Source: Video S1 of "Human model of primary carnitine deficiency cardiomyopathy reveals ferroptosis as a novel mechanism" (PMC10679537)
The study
The authors use CRISPR-Cas9 on a human induced pluripotent stem cell line to disrupt the carnitine transporter OCTN2 (knockout, or the N32S point mutation). They differentiate the cells into cardiomyocytes, cast them in fibrin as engineered heart tissues (EHTs), and compare these with the isogenic control.

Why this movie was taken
It is one of three example recordings, one per genotype, for the video-optical contraction analysis. This one should be the unedited control, OCTN2 (+/+). A single EHT, a strip of tissue held between two flexible silicone (PDMS) posts, is filmed without electrical pacing. The image is greyscale, with no fluorescent marker or colour code, in one panel. Scale bar 1 mm. Tissue age, frame interval and duration are not given for this movie; many frames are repeats (about 443 distinct of 3999).

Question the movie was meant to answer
Does the tissue change length or move its posts when left unpaced, and if so, how much and in what temporal pattern?

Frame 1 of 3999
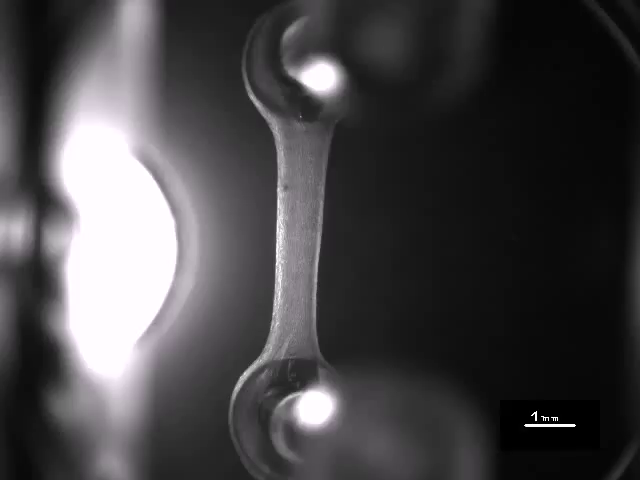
The heart muscle here is an engineered strip in which cardiomyocytes derived from human iPSCs, cast in fibrin, have remodelled their matrix into one coherent tissue anchored around two flexible silicone posts. The strip has compacted to a waist a little under 1 mm wide, with about 4.5 mm of tissue between the post heads. It flares where it wraps each head, and its fine lengthwise grain suggests that cells and matrix have aligned along the line of tension, although single cells and sarcomeres are not resolved.

In such tissues, cells with pacemaker-like activity fire spontaneously and gap junctions spread the action potential. Calcium entry then triggers release from the sarcoplasmic reticulum, and the sarcomeres shorten. The posts bend inward, store elastic energy and re-stretch the muscle as calcium is cleared, so their movement reports force and rhythm. Without pacing, the recording tests whether the tissue starts its own beat. As the presumed OCTN2 (+/+) control, it should take up carnitine and so import long-chain fatty acids into mitochondria, but neither genotype nor metabolism is visible.

For now the strip is intact, straight and attached at both ends, probably under resting tension. One frame cannot tell whether it is relaxed or mid-beat, so this length is only a provisional reference.

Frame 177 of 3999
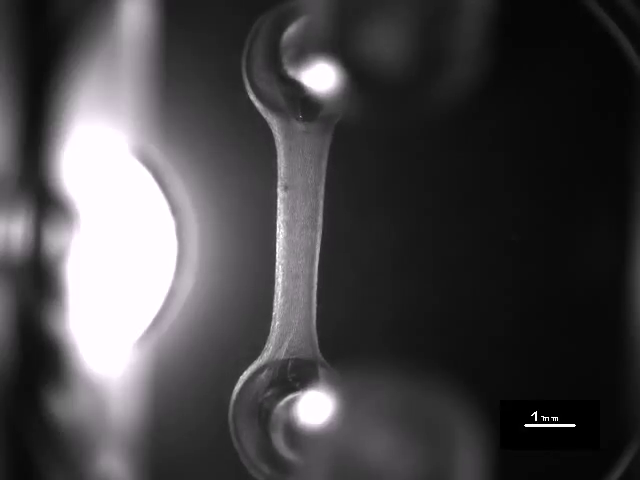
The muscle contracts spontaneously in this interval. It begins to shorten near frame 35, peaks near 50 with the lower post head drawn in by about 0.5 mm and the upper by 0.4 mm, and has largely re-stretched by 76. The strip is then almost 0.9 mm, or about 19%, shorter; frame 60 already catches it relaxing. Opposite movement of the two heads rules out stage drift. As shortening starts, displacement grades smoothly along the strip, so its cardiomyocytes pull together against the load rather than one end at a time. Probably a pacemaker-like depolarisation spread through gap junctions and triggered a calcium transient almost synchronously along the tissue; neither signal is visible here.

Shortening takes roughly 12 frames and relaxation about 18, as if calcium removal and cross-bridge detachment are slower than activation. After 89 the muscle gives up only a last trace of pull, and by 177 the bent posts have restored the length of frame 1, which supports frame 1 as its relaxed reference. One beat gives no rhythm yet.

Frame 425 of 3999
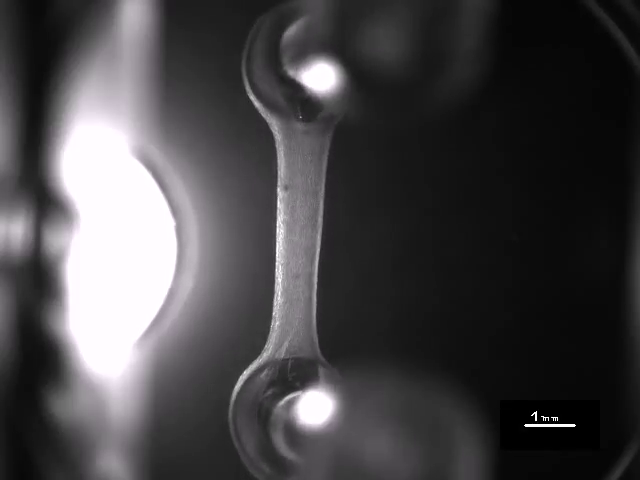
The muscle beats twice more, so it is repeating its own excitation-contraction cycle rather than giving an isolated twitch. The first of these contractions peaks near frame 227 and the second near 394, each drawing the lower post head in by about 0.5 mm and the upper by 0.4 mm, as in the first beat. Frame 249 catches the tail of one relaxation, 381 the start of the next shortening, and 403 the force already falling.

The three beats so far are about 175 and 168 frames apart, which suggests a fairly regular rhythm. Each active phase lasts about 42 frames and is followed by a rest roughly three times as long, probably while calcium is low and pacemaker-like cells depolarise toward threshold. The frame interval is unknown, so this gives no rate per minute. Equal excursions and a return to within a few hundredths of a millimetre of the reference length by 425 give no sign of lost force or residual tension.

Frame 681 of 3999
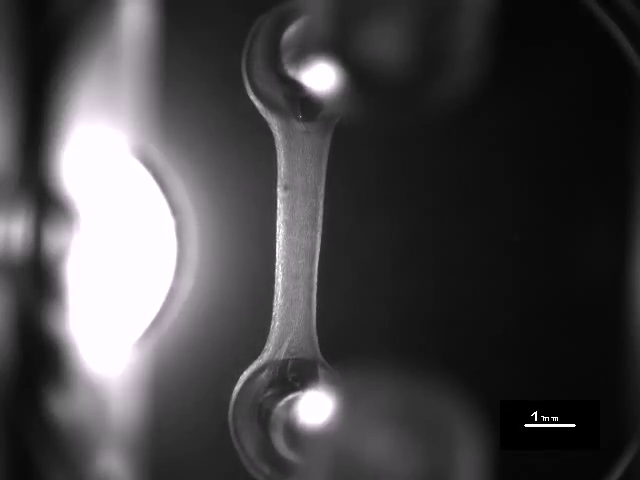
The muscle completes another spontaneous beat and fully relaxes, so its rhythm now looks steady. It is at its reference length at frame 547, reaches peak shortening near 567 with the lower post head drawn in by about 0.5 mm and the upper by nearly 0.4 mm, and has only about 0.05 mm of pull left at each head by 589. The strip shortens without buckling, and the active phase again takes about 42 frames.

This contraction comes about 173 frames after the previous one, close to the 168 and 175 before it. The strip then stays at rest through 681, with no visible partial twitches. Contraction thus occupies roughly a quarter of the cycle. The long pause probably reflects slow pacemaker-like depolarisation, while unchanged resting length argues against residual tension building up between beats. The peak pull equals that of the earlier beats, with no sign of fatigue.

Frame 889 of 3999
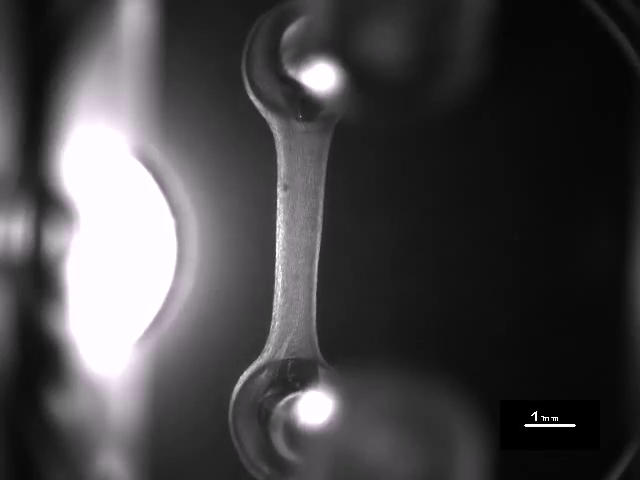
The muscle fires another unpaced beat and then rests fully, extending its slow, regular rhythm. The contraction begins near frame 725, peaks near 743 with the lower post head drawn in by about 0.5 mm and the upper by 0.4 mm, and is nearly over by 768; frame 750 already catches early relaxation. The strip is relaxed at 716 and again by 785. This beat comes about 176 frames after the last, so the four intervals so far lie between 168 and 176 frames. Such small differences are not evidence of arrhythmia.

From 785 to 889 the tissue holds its reference length, with no visible extra contraction. The next beat should be close if the pacemaker-like cells keep time. Repeated complete relaxation implies enough ATP for cross-bridge detachment and calcium reuptake. It does not show which fuel supplies that ATP, since glucose in the medium could probably support such brief work even without carnitine uptake.

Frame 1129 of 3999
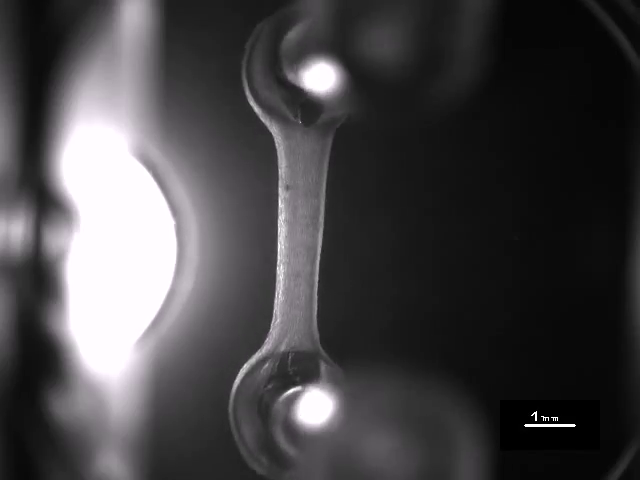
The muscle fires two spontaneous beats, and at frame 1129 it is relaxing from the second. The first peaks near frame 931 and is almost over by 953; the second starts near 1094 and peaks near 1108. Both draw the lower post head in by about 0.5 mm and the upper by about 0.4 mm. The first comes about 188 frames after its predecessor, the longest cycle so far, and the second follows after 179. The extra time was spent in diastole while the pull stayed the same, so pacemaker-like cells probably reached threshold a little later, with no change in the contractile machinery.

The second beat goes from rest to peak within about 15 frames, yet some 20 frames after the peak, at 1129, the lower head is still about 0.15 mm inward. That fits fast, synchronised calcium release followed by slower calcium reuptake and cross-bridge detachment, as in the earlier beats. The muscle otherwise rests from 975 to 1085 without visible extra beats.

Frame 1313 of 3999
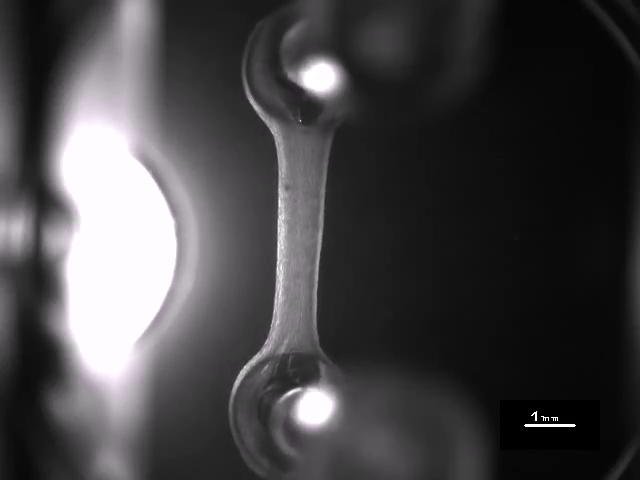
The muscle fires again and is now in the last part of its relaxation. The strip rests at its reference length from frame 1160 to 1252, then begins to shorten near 1273. By 1289 both post heads are pulled inward, the lower by about 0.5 mm and the upper by 0.4 mm, so frame 1282 was still on the way up. At 1313 the lower head is still a little under 0.1 mm short of rest. This beat comes about 181 frames after the last. Intervals now range from 168 to 188 frames, so timing wavers slightly around a stable rhythm. One dominant pacemaker-like region, or a tightly coupled cell network, probably sets it.

A small residual pull again remains after most of the force has gone, as at 1129. Relaxation outlasts shortening in this beat too, probably limited by calcium removal and cross-bridge detachment, with some viscoelastic drag from the tissue. The full rest before this beat argues against diastolic tension accumulating.

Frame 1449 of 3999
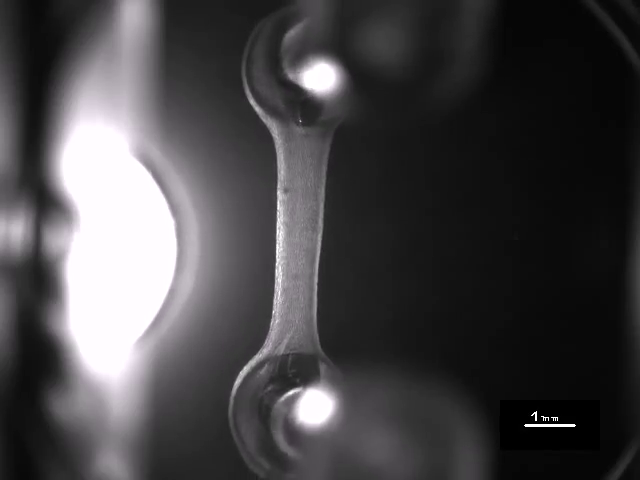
The muscle finishes relaxing, rests through a long diastole and is just starting its next beat at frame 1449. The last pull left at 1313, a little under 0.1 mm at the lower post head, is gone by 1369, so it was a relaxation tail. From then to 1443 both heads hold their rest positions, with no partial or premature twitch. At 1449 both have moved toward each other by nearly 0.1 mm, so calcium is probably just rising and the first cross-bridges pulling.

This onset comes about 173 frames after the previous one, so the pacemaker-like activity is keeping time. During the quiet phase, sarcomeres had probably disengaged with calcium low while pacemaker-like cells drifted toward threshold. A steady diastolic length with no visible aftercontractions gives no hint of large spontaneous calcium release between beats, although local calcium events too weak to bend the posts would be missed.

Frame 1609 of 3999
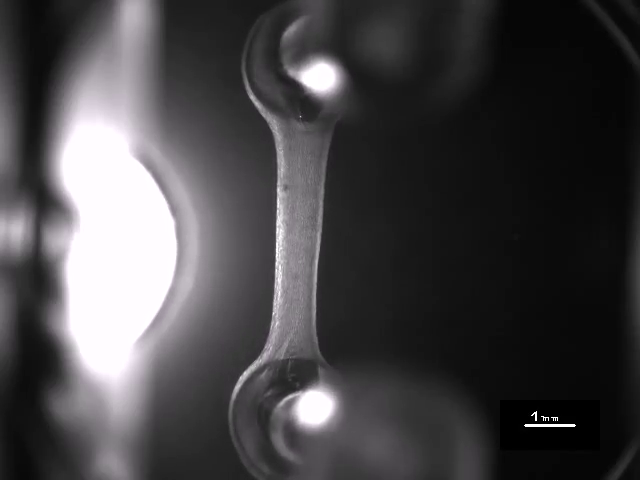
The muscle completes the beat it was starting at frame 1449, then returns to full diastole. Shortening peaks near 1465, with the lower post head drawn in by about 0.5 mm and the upper by 0.4 mm, and only a few hundredths of a millimetre of pull remain by 1499. The strip then holds its resting length through 1609, with no visible extra contraction.

The beat comes about 174 frames after the last, so the pacemaker-like activity is still keeping its rhythm. Frame 1476 catches the force already falling, which is why its pull of about 0.3 mm looks smaller; the peak equals that of earlier beats. The whole active phase takes about 44 frames, with relaxation again longer than shortening, and only a small residue lasts beyond it. Calcium has probably been cleared and most cross-bridges have detached. If the rhythm holds, the next beat should begin soon after this frame.

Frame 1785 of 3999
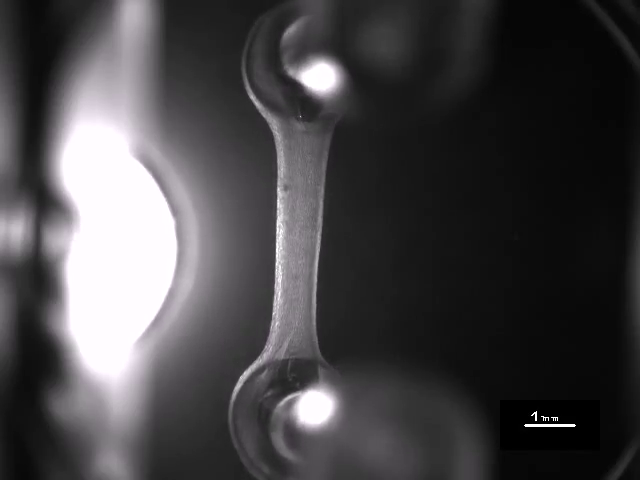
The muscle fires its next spontaneous beat on schedule and is back in diastole by the end of the interval. It is at rest at frame 1609 and begins to shorten near 1626. By 1639 it pulls the lower post head in by about 0.5 mm and the upper by nearly 0.4 mm, so the strip again shortens by just under a fifth. The unchanged excursion gives no sign of fatigue.

The lower head again travels about a quarter farther. Muscle in series pulls about equally on both ends, so this probably reflects a more compliant post or a different tissue height on it, not stronger cells at that end.

At 1668 an inward pull of about 0.05 mm remains at each head; from 1697 to 1785 the muscle rests without extra twitches. Nine cycles since the first beat average about 177 frames, consistent with steady pacemaker-like firing. The next beat is due near 1820.

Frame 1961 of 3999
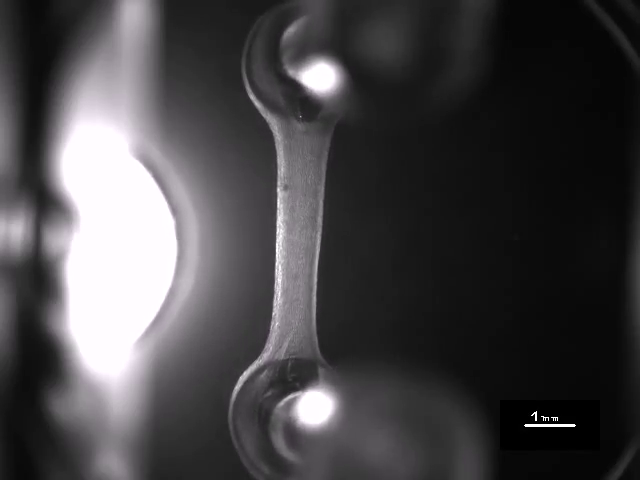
The muscle fires the beat due near 1820 and then rests for the remainder of the interval. By frame 1814 it already pulls the lower post head in by 0.44 mm and the upper by about 0.35 mm, and it peaks a few frames later at the usual 0.5 and nearly 0.4 mm. By 1844 it is almost fully re-stretched, and it holds its reference length from 1873 to 1961 without extra twitches.

The beat comes about 177 frames after the last, with the same excursion, so contraction is closely reproducible. At 1844 the lower head is still about 0.05 mm inward, as at 1668. This small, slow tail of relaxation is probably the last cross-bridges detaching plus viscoelastic drag.

Weak inward-rectifier potassium current is often blamed for the automaticity of iPSC-derived cardiomyocytes, but other engineered heart tissues beat spontaneously despite atrial-like inward-rectifier current and a resting potential near -75 mV (PMC5918194). Which currents drive the drift to threshold here is therefore open. The next beat is due near 2000.

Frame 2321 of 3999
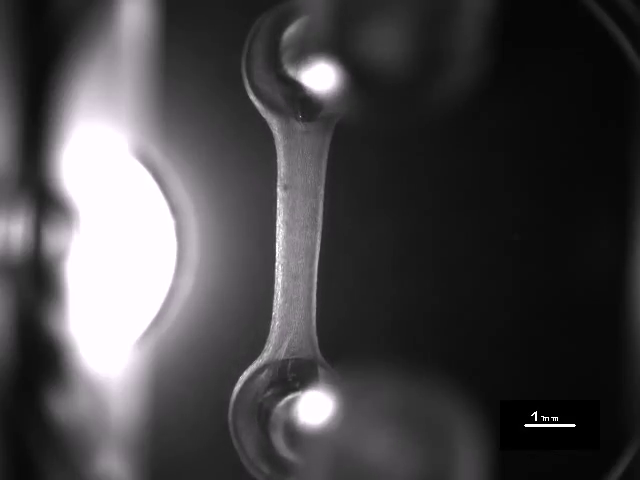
The muscle fires two more spontaneous beats and returns to diastole after each, with pull and timing essentially unchanged. The contractions peak near frames 1990 and 2165, and in each the lower post head is drawn in by about 0.5 mm and the upper by nearly 0.4 mm, so the strip again shortens by about 19%. They come about 171 and 174 frames after the beats before them, so no cycle was skipped.

In the second beat the muscle is at rest at 2143, and most of the contraction is over by 2190, within about 42 frames. At 2185 the lower head is still about 0.1 mm inward, and the last few hundredths of a millimetre fade slowly over the next tens of frames. This again fits slower calcium removal and cross-bridge detachment after fast activation.

The tissue then rests through about 2318 without aftercontractions. Pacemaker-like cells are probably close to threshold, with the next contraction about to begin.

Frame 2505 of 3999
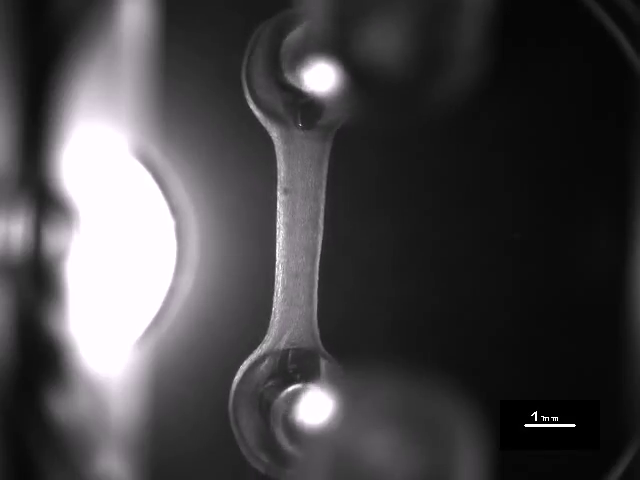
The muscle completes one beat, rests, and is caught in another at 2505, so it keeps starting its own contractions on schedule. The first peaks near frame 2340 at the usual excursion, with the lower post head drawn in by about 0.5 mm and the upper by nearly 0.4 mm, about 174 frames after the last beat. Frame 2352 catches it relaxing, with the lower head about 0.3 mm inward. By 2382 only about 0.02 mm of pull remains, and the strip rests through 2474. By 2505 both heads are drawn inward again by roughly 0.15-0.2 mm, while the tissue stays straight under load.

The smaller pull at 2352 was sampled past its peak and does not show weakening. At 2505 calcium is probably still rising and cross-bridges recruiting, since this beat began only a few frames earlier. The return of the full peak shows that force is well reproduced from beat to beat, and the full rest between beats shows no residual tension.

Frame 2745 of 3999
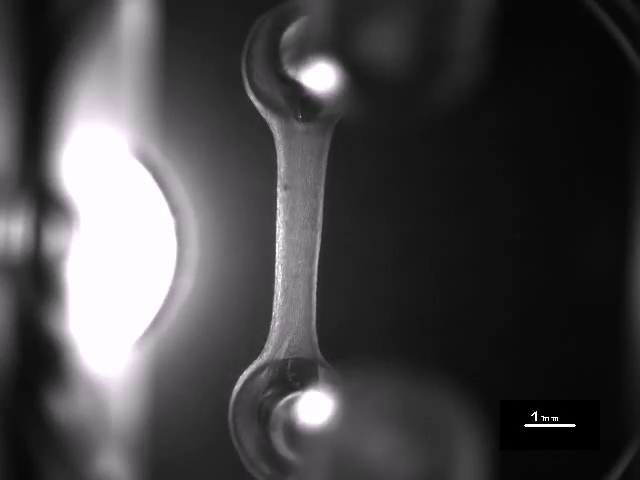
The muscle finishes the beat that was starting at 2505, rests, then contracts and relaxes once more. The first beat peaks near frame 2520 and the second near 2691, each with the lower post head drawn in by about 0.5 mm and the upper by 0.4 mm. They come about 181 and 173 frames after their predecessors. The muscle is in diastole from 2569 to 2657, with no visible extra twitch.

The second beat shows the time course well. The muscle is at rest at 2675, peaks about 15 frames later, is still near 0.4 mm at the lower head at 2701, and has lost nearly all its pull by 2723. It holds more than half of its peak shortening for about 27 frames, probably while calcium stays raised and cross-bridges keep cycling. Re-stretch again takes longer than shortening, consistent with calcium removal and cross-bridge detachment limiting the end of the beat.

The muscle is in diastole at 2745, with the next beat due near 2870.

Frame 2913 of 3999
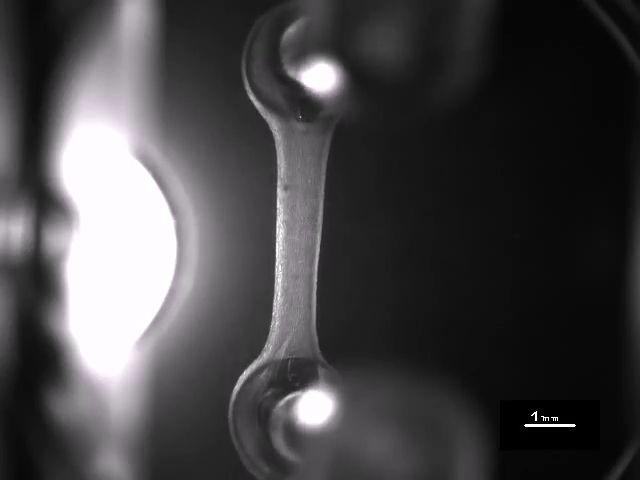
The muscle fires one more spontaneous beat and relaxes again, with timing inside its usual range. Both post heads are still at rest at frame 2857, but shortening begins almost at once, peaks near 2871 with the lower head drawn in by about 0.5 mm and the upper by nearly 0.4 mm, and is nearly over by 2898. At 2885 the force is already falling, with the lower head still 0.38 mm and the upper 0.28 mm inward, and the strip is re-stretched by 2913.

The beat comes about 182 frames after the one before, near the upper end of the intervals seen so far, which run from 168 to 188. A difference of a few percent is ordinary for spontaneously firing cells and needs no special cause; pacemaker-like cells probably reached threshold slightly later. Pull and contraction duration are unchanged, so the contractile machinery is not weakening. The next beat is due near 3050.

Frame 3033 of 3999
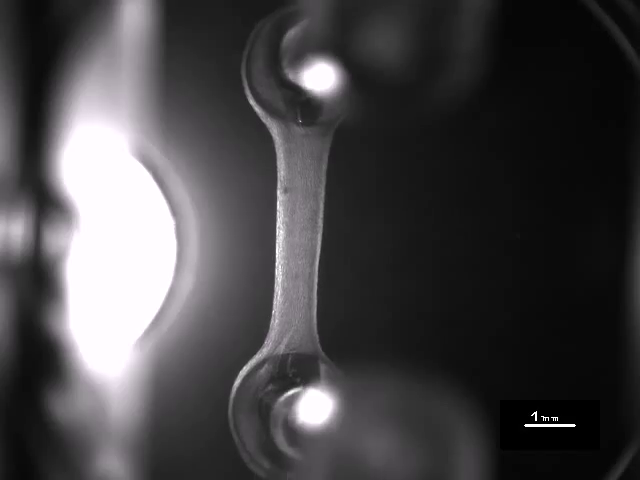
The muscle rests through most of this interval, then starts its next spontaneous contraction. It holds its relaxed length through frame 3018, with no partial twitch. By 3033 both post heads have moved toward each other by roughly 0.1 mm, which fits early shortening: calcium is probably just rising and the first cross-bridges are pulling. A relaxation tail is ruled out because the tissue was at rest about 15 frames earlier, though the peak of this beat is still to come.

This onset comes about 173 frames after the previous one, close to the average, so the pacemaker-like cells reached threshold at their usual pace and the rhythm shows no slowing trend. The quiet diastole again shows no visible aftercontractions, so nothing hints at large spontaneous calcium release between beats.

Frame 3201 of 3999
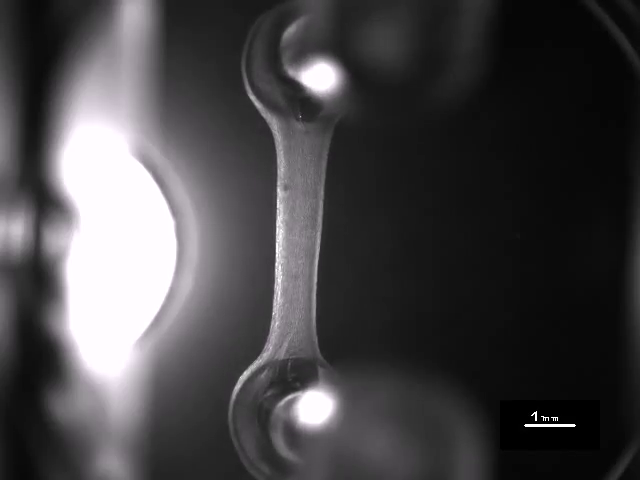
The muscle completes the contraction it was starting at frame 3033, then returns to full diastole. Shortening peaks near 3047, with the lower post head drawn in by about 0.5 mm and the upper by 0.4 mm, so 3033 was indeed early shortening rather than a relaxation tail or a weak beat. At 3061 the force is already falling, with the lower head about 0.3 mm inward. By 3089 the posts have almost fully re-stretched the strip, with only a few hundredths of a millimetre left, and it rests from 3117 to 3201 without visible extra twitches. Calcium has probably been cleared and most cross-bridges have detached.

The beat comes about 172 frames after the last, within the usual spread, so one dominant pacemaker-like region probably still leads. The peak pull equals that of earlier beats, so the tissue has not lost force. The next beat should come near 3225.

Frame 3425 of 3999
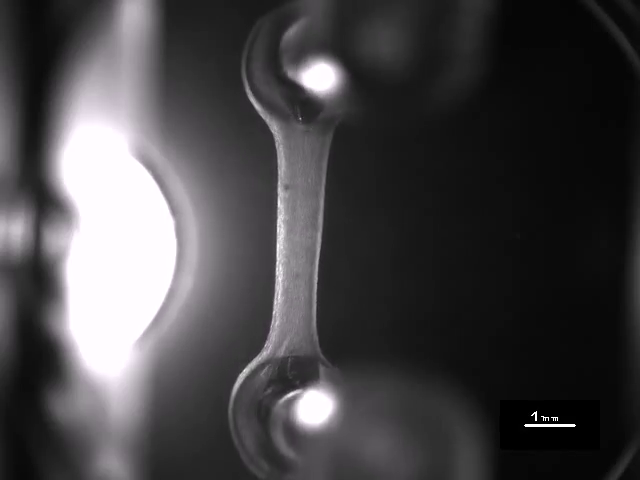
The muscle fires two more spontaneous beats, and at frame 3425 it is finishing the second. At 3238 the lower post head is drawn in by about 0.25 mm and the upper moves toward it. The strip is then at rest from 3276 to 3350, with no extra twitch. At 3388 both heads are pulled inward again, the lower by about 0.2 mm, and by 3425 each is only about 0.05 mm from its resting position.

The two contracted frames lie 150 apart, but this need not mean a faster rhythm. With a beat due near 3225, frame 3238 probably catches relaxation and 3388 early shortening before a peak near 3400, which would also explain the smaller pulls without lost force. The residue at 3425, with both heads moved toward each other, gives some support to a small, slow relaxation tail, probably the last cross-bridges detaching plus viscoelastic drag. Full re-stretch in the coming frames would separate that from a raised resting tension.

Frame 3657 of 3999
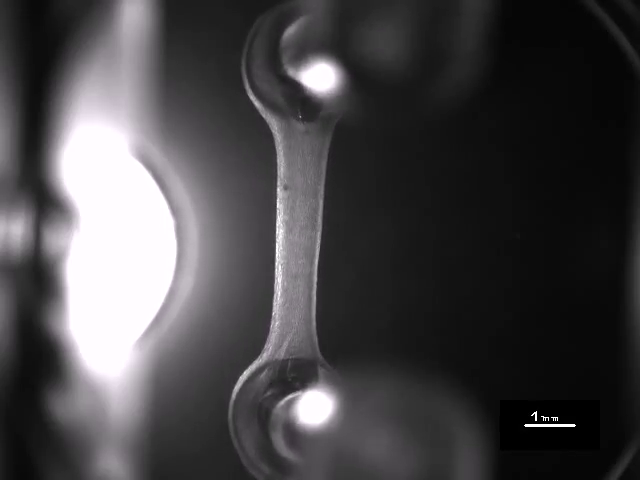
The muscle finishes relaxing, rests, then fires one full spontaneous beat and returns to diastole. By 3481 both post heads have moved outward the last 0.05 mm left at 3425, so that residue was a relaxation tail, not raised resting tension. The strip then rests through 3547 without extra twitches. It begins to shorten near 3558 and peaks near 3571, with the lower head drawn in by about 0.5 mm and the upper by nearly 0.4 mm. This full excursion argues that the smaller pulls at 3238 and 3388 were sampled off-peak.

The muscle goes from rest to peak within about 15 frames, yet at 3591, some 20 frames later, still holds the lower head about 0.2 mm inward, reaching rest by about 3613. As in earlier beats, this suggests rapid, synchronised activation and slower calcium removal and cross-bridge detachment. The beat comes about 174 frames after the previous one, with the next due near 3750.

